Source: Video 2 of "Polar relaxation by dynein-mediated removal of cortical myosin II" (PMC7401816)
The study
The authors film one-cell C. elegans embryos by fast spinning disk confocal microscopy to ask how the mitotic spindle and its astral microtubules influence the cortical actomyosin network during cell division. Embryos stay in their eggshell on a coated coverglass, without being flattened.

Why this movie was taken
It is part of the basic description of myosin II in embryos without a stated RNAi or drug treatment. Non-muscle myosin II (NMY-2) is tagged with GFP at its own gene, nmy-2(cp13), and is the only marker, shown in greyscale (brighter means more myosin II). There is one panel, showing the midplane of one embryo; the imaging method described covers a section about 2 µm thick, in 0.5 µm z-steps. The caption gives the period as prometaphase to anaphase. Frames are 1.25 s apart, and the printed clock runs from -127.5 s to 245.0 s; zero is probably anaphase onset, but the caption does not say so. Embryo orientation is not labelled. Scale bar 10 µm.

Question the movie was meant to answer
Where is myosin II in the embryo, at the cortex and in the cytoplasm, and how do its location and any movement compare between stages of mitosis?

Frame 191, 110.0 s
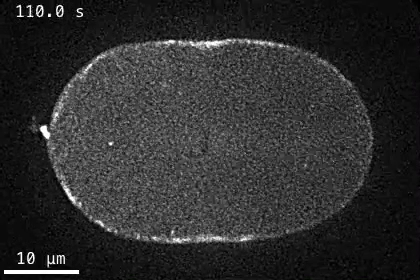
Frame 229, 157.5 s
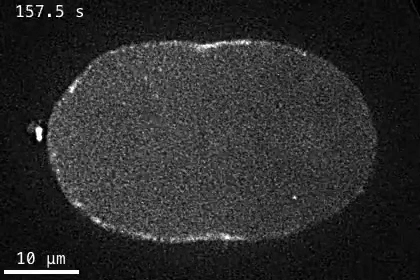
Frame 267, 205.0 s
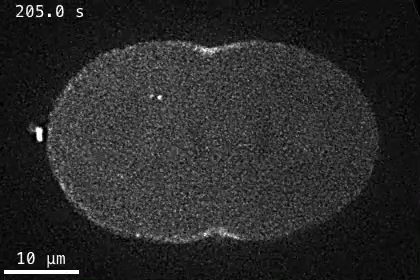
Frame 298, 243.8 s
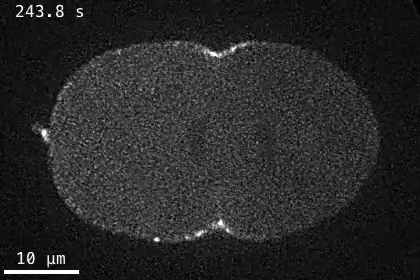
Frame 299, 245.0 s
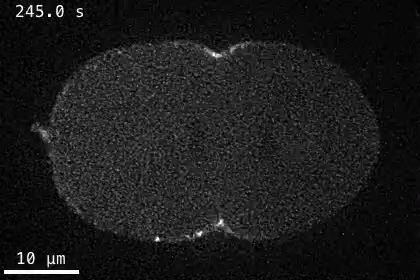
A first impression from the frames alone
Successive inward myosin spots reuse nearly the same narrow corridor and often travel in pairs or threes. Seen: spots at about 137, 149, 159, 170, 180, 191, 201, 205 and 212 s all lie within a corridor roughly 1-2 µm wide along the embryo axis, at depths between the subcortex and the presumed anterior pole. At 170 and 180 s there are three together, and at 201-205 s two lie side by side, with one left at 212 s. The opposite flank has a smaller cluster (two spots each at 170 and 180 s) more anteriorly. Random departure from the whole anterior cortex would give spread-out tracks. Established: astral microtubules can act as tracks for dynein cargo, and the study's companion embryos lose the motion without dynein or LIN-5. Inference: a local cortical site may release myosin repeatedly, or one long-lived microtubule bundle may serve several cargoes. The drop from two spots to one could be fusion, dissolution or leaving focus. The direction is expected; the reuse of a corridor is not covered by the background.

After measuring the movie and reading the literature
Myosin spots share an aster-shaped path inward
In one dividing worm embryo, seven linked tracks of bright myosin spots lie in one narrowing wedge beside the front spindle pole, but only three make clear inward runs and none can be traced to the cortex in the imaged plane, so the shared path fits the known radial microtubule aster and does not show one release site or one microtubule bundle.

After anaphase onset, bright myosin II spots enter the anterior cytoplasm of this worm zygote. The first reader saw them reuse one corridor and suggested one release site or one microtubule bundle. Neither can be tested directly: this embryo has no tubulin or membrane marker and no z-stack.

Confinement is real. In frames 213-273, 139 of 139 strong detections in the upper anterior interior fall in a band about 4 µm wide, with two to four spots present together. The succession is weaker than stills suggested: 7 linked tracks, probably 6-7 spots, of which 3 make clear inward runs; one lasts 82 s and supplies many of the sightings. With 6-8 independent units, such clustering has p of 0.05-0.10 under a uniform null, after the fact.

The band is a wedge, 3.2 µm wide at its mouth and 0.7 µm near the pole. The pole position, mirrored from the posterior side, is x 152-154, matching the narrow end. That fits a radial aster. The fit is imperfect: the three runs meet at a loosely bounded point compatible with the pole, but the closest two, 16 s apart and 0.4 µm from each other, are parallel and define no meeting point. Linear extrapolation misses the pole by 1-2 µm, and speeds are below the paper's mean.

No in-plane release is seen: 0 of 7 tracks lead back to the cortex, although 124 of 125 implanted spots at nominal depths of 1-4 µm are found and Video 3 shows one traceable departure. Entry from out of focus is inferred. Co-resident spots do not move together consistently, but a shared fibre remains possible. One of two spots disappears by fading or defocus rather than fusion.

The many-spot pattern repeats in 0 of 2 other untreated embryos; travel and dwelling recur in 2 of 2. The one dhc-1 and one lin-5 embryo show no comparable tracks, with implanted spots found in 53 of 54 cases.

The paper already reports pole-directed transport, its loss with nocodazole or without dynein or LIN-5 (Fig. 2), and pooled transverse paths (Fig. 1E), which its authors relate to aster geometry. What remains is a description of crowding in one embryo, of modest interest.

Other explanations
1) One lasting microtubule or bundle used by successive spots: about 12%. For: 2 of 3 runs are parallel, 0.4 µm apart. Against: third run has another slope; the band is 3 µm wide at its mouth; co-resident spots do not move together consistently (dy correlation -0.26 to 0.87 in short windows). Untested: no tubulin.
2) One cortical site releasing repeatedly: about 5%. In-plane departure seen in 0 of 7 despite 124 of 125 implants found; cortex peak at x 110-189 is flat, 98-116 grey levels. Out-of-plane site not excluded.
3) A dwelling body 4-6 µm deep that splits or sheds: about 13%. Lines diverge and converge near frames 245-250, but crossing looks the same in projection.
4) Spots carried with the aster or other motion: about 5%. Highest co-movement pairs (0.87; 0.69-0.75 for others) would fit; runs of 3.4-3.5 µm beside dwelling spots do not.
5) Noise or compression: rejected by SNR 8-14 and persistence.
Two spots to one, frames 264-270: weaker spot 2038->1615->985 while the stronger stays about 2400-2800, favouring fading or defocus over fusion.

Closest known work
Nearest, PMC7401816 (opened, passages and the figures listed): same particles, direction and aster-shaped pooled distribution. Left as new: only the within-embryo description of 7 tracks sharing a wedge, with two near-parallel runs 16 s apart, n = 1 embryo. PMC2924899 (opened, in part): membrane tubes pulled toward centrosomes in anaphase, many at once, 0.91 µm/s, posterior-enriched, mostly after cortex weakening; no repeated-site analysis in the parts read. PMC5552355 and PMC9799973 (abstracts only): dynein organelle transport; aster-dependent ECT-2 loss.

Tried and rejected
Needed but impossible here: tubulin in the same embryo (one fibre?), unprojected z (out-of-plane source?), many embryos tracked (0 of 2 repeat so far). Tests run: convergence of runs is weak and fails for the closest pair. Uniform-angle null: counting 14 linked tracks as independent looks extreme, but with 8 or 6 independent units p = 0.05 and 0.10, post hoc, so it is not established as non-random. Co-movement inconsistent (a check's first attempt crashed). Detector controls: implanted spots found in 22/22 V3, 26/27 V4, 27/27 V5, so absence there is not from missed spots of scaled brightness; V4/V5 are one embryo each. Main-movie implants used the automatic edge finder, which erred for some tracks, so some implant depths are only nominal. Direct anterior pole detection was unstable because spots contaminate it; mirrored instead. V8 tracks after about frame 97 are mostly furrow and were discarded. Searches found no paper on repeated-site myosin internalisation.

